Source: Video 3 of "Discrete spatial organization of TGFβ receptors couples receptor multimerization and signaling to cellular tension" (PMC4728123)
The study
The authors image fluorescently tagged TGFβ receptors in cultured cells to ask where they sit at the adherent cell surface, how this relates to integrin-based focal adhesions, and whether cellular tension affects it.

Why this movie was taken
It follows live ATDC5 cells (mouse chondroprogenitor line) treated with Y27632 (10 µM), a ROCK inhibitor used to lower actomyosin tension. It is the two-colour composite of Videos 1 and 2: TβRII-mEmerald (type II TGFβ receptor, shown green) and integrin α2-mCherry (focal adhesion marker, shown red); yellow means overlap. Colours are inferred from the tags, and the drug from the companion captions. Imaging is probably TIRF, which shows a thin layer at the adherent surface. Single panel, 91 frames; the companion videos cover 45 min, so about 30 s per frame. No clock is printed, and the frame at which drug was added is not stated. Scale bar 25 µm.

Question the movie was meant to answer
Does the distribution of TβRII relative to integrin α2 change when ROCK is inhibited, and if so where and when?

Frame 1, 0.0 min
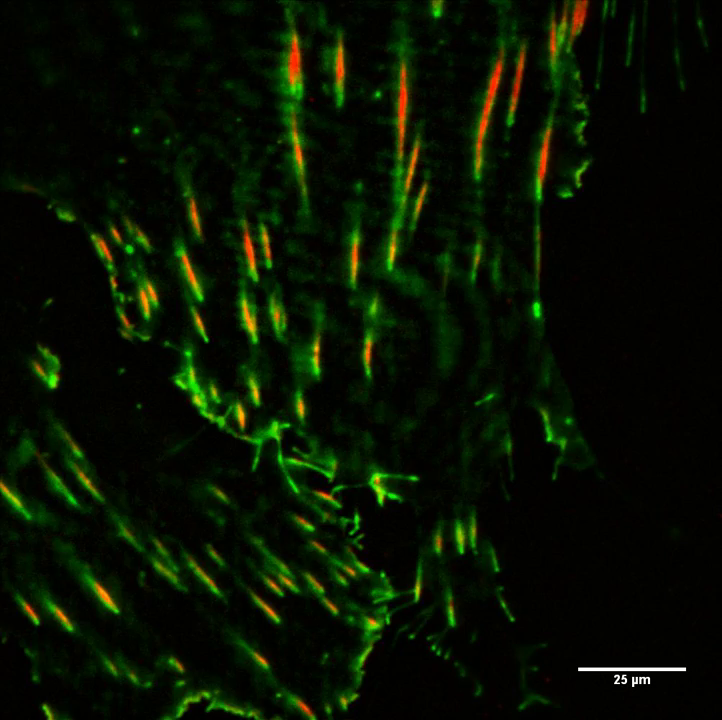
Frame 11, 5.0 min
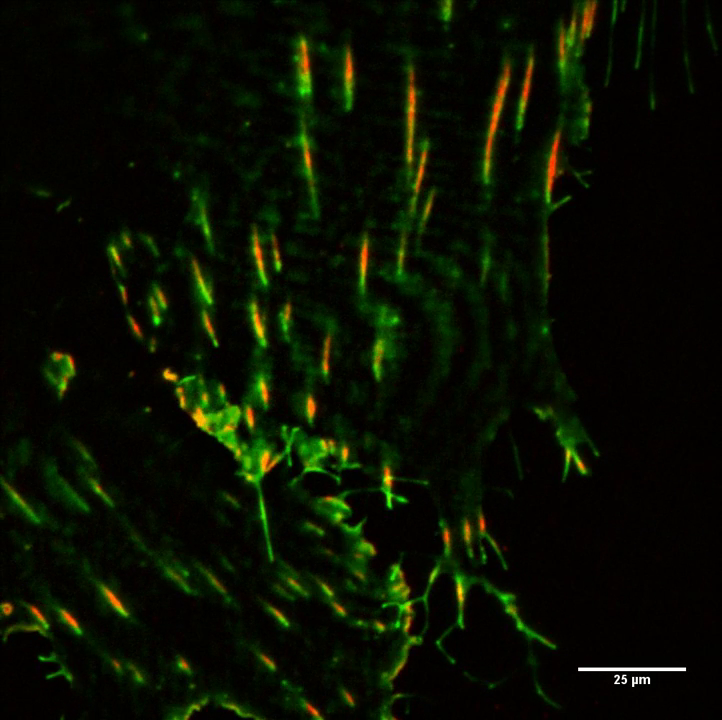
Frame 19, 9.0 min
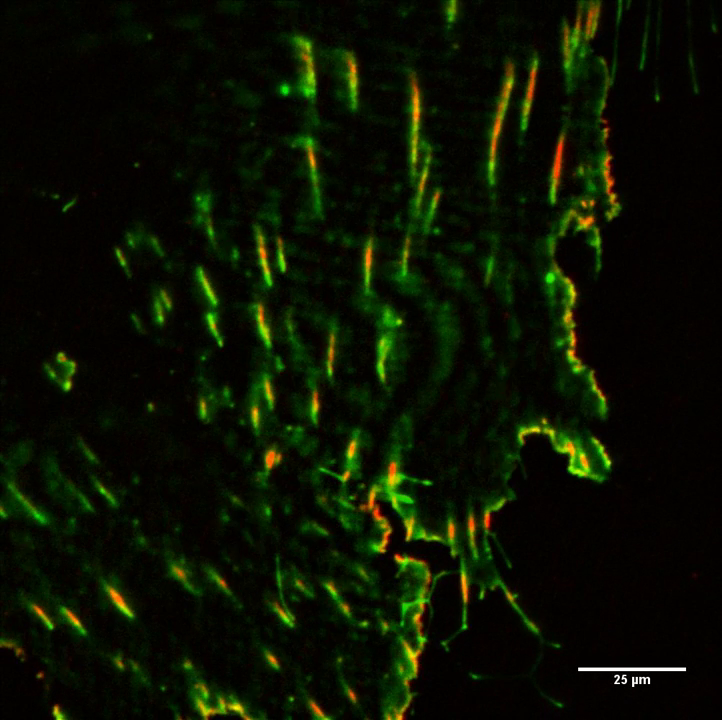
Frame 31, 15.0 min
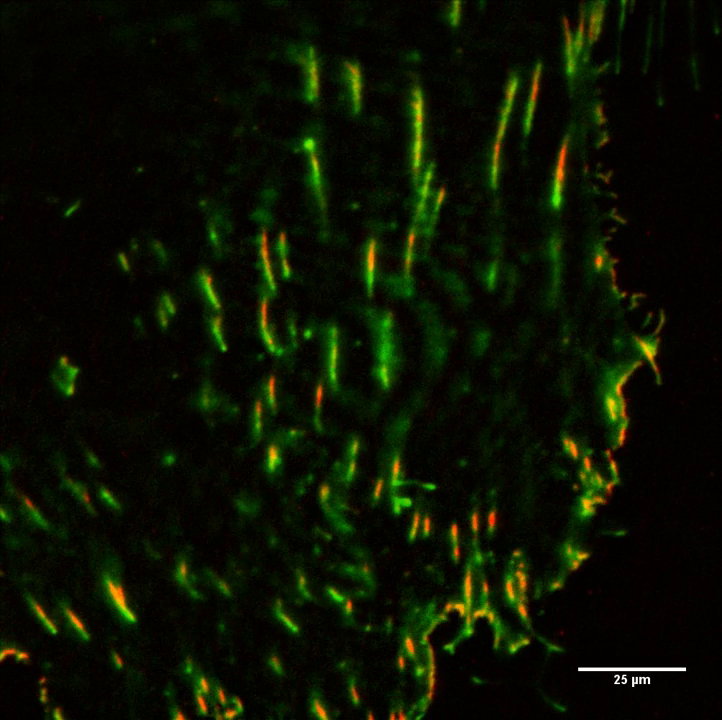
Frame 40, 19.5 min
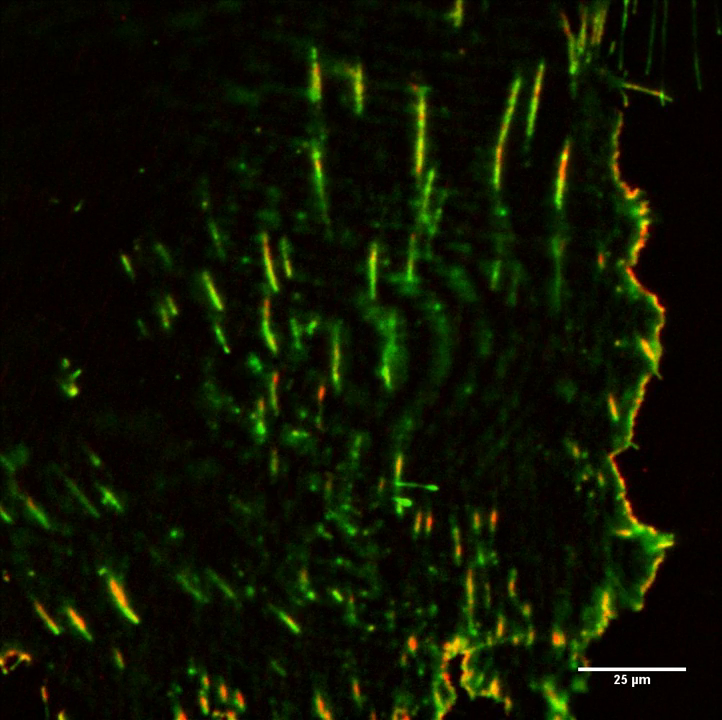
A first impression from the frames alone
TβRII enters large integrin cores before integrin clearly leaves. Seen: at 0 min the long cores are integrin-dominated and TβRII flanks them. By 5 min TβRII runs along the cores, while my earlier notes put their integrin only about a quarter lower, with the two longest still bright when entry began. The cores then stay TβRII-occupied to 45 min. Inference: lower force may open a core that excluded the receptor, so receptor position could respond to tension faster than adhesion composition does. Alternatives are less mEmerald quenching by mCherry, a change in membrane-to-glass distance, or unmasking in the composite.

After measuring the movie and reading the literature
Receptor fills adhesions before their integrin visibly fades
In one drug-treated cell, the TGFβ receptor lining both sides of four large adhesions closed into the middle within about 2–3 minutes, while the displayed integrin there had dropped by only a few per cent; the paper already shows the filling, and because the integrin movie was saturated and brightened over time, the order of events is not proven.

Large adhesions in this cell begin with integrin α2 in the middle and TGFβ receptor II along both sides. Does the receptor enter before integrin leaves? The tests that would settle it, raw red intensities, a marked drug frame, an untreated movie and a membrane control, are not available. What follows is one cell.

The entry is real. Of 20 adhesions tracked, four had a measurable receptor-poor centre at the start, and all four lost it by 2 minutes. In the two longest, the centre rises from 0.74 and 0.82 of rail brightness to 0.98 and 1.00 at 2.5 minutes. The green-only companion video, with red used only to set the axis at the first frame, agrees for three of the four. Defocus would widen the band; it narrows. In the two longest, total receptor signal hardly changes while the centre gains 35-47% and the shoulders lose over 20%; in core 2 the total rises by a quarter. Inward movement is the simplest reading.

The order is less secure. When the dip is lost, displayed integrin is at least 0.98 of its start in four of four, and 0.96-1.00 relative to a neighbouring stable adhesion. But nine of ten adhesion segments contain saturated pixels; the least saturated segment supports entry first, while the next shows an 11% relative loss. Red noise in empty background rises about 1.3-fold by 2.5 minutes and 1.9-fold by 5, with green flat, implying progressive brightening. Other reference adhesions disagree by up to 15%. The most stable adhesion gained receptor latest, mostly at 10-20 minutes, which leaves linked loss and entry possible, although its integrin was still near its start when receptor had risen. The lack of correlation across 20 adhesions is weak, because 16 had no dip to lose.

The source paper already reports the central event: the ring collapses within 15 minutes and receptor converges on integrin, with line profiles from what appears to be this cell, and with blebbistatin. Label swap, receptor-only and Alk5 images make quenching an unlikely cause of the starting exclusion. No figure times entry against integrin loss. Elsewhere the same drug misaligns adhesion actin at 3 minutes, before major plaque loss, which makes an early opening plausible but tests nothing here.

So: entry seen in four of four eligible adhesions, and faster than the reader said; priority over integrin loss about even odds; cause, including force-gating, untested.

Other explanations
1. Integrin leaves at the same time, hidden by rescaling and saturation. FOR: red noise up about 1.3-fold at 2.5 min and 1.9-fold at 5 min, green flat; 9 of 10 segments saturated. AGAINST: core 8-relative red, insensitive to shared gain, still 0.96-1.00 at dip loss in 4 of 4; unsaturated shoulders 0.96-0.99 in cores 5 and 6 at 2.5 min. Bleach correction would be legitimate, but I found no mention of it. About 40%.
2. Less mEmerald quenching as mCherry bleaches. FOR: red gain rise is consistent with bleaching. AGAINST: flat total with shoulder loss in cores 5 and 6; exclusion persists with swapped labels and with TβRII alone, and Alk5 fills the α2 cores (Figure 3B,E,H). Those controls test the starting pattern, not its collapse under drug. About 5% for entry; may contribute to later total rise.
3. Membrane-to-glass distance or focus. FOR: jitter at 0.5-1 min; no membrane control. AGAINST: band narrows and stays so. About 15% as a major contributor.
4. Channel misregistration or display unmasking. AGAINST: dip loss is in green alone; Video 1 is stabilised differently but this does not create it. Below 5%.
5. Adhesion narrowing below resolution. AGAINST: red FWHM 1.63-1.75 µm in cores 5 and 6 to 3 min, though saturation limits it. About 10%.

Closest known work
PMC4728123 (source; opened, passages and all figures): nearest. Same collapse and convergence in apparently the same cell; what is left as new is only the minute-scale order, and that is unproven.
PMC3767655 (opened, passages): Y-27632 removes plaque proteins in sequence (VASP and zyxin τ 7-8 min; talin, paxillin, ILK about 16; FAK, vinculin, kindlin-2 25-28), with actin misaligned by 3 min before major plaque loss. Same drug and dose, similar order idea; no TβRII or entering receptor; HeLa and REF52.
PMC12752613 (search result opening only, not opened): large glycoproteins sterically excluded from adhesions; no ROCK inhibition or TβRII.
Five searches returned no paper timing TβRII entry against integrin loss; a limited open-access title and abstract search.

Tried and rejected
Global registration to frame 1: large drift, replaced by per-core tracking. Centre/flank half-times before 75% red in 19 of 20 adhesions: rejected as evidence, since 16 had no qualifying dip. Gain-divided red as a loss measure: bleaching and protein loss cannot be separated. Core 8 alone as reference: cores 16, 4 and 19 do not agree with it closely. Cores 0 and 8 as extra dip cases: dips weak or not reproduced between the two tracking methods. Lower-field tracks that lost their target by 45 min were not used.

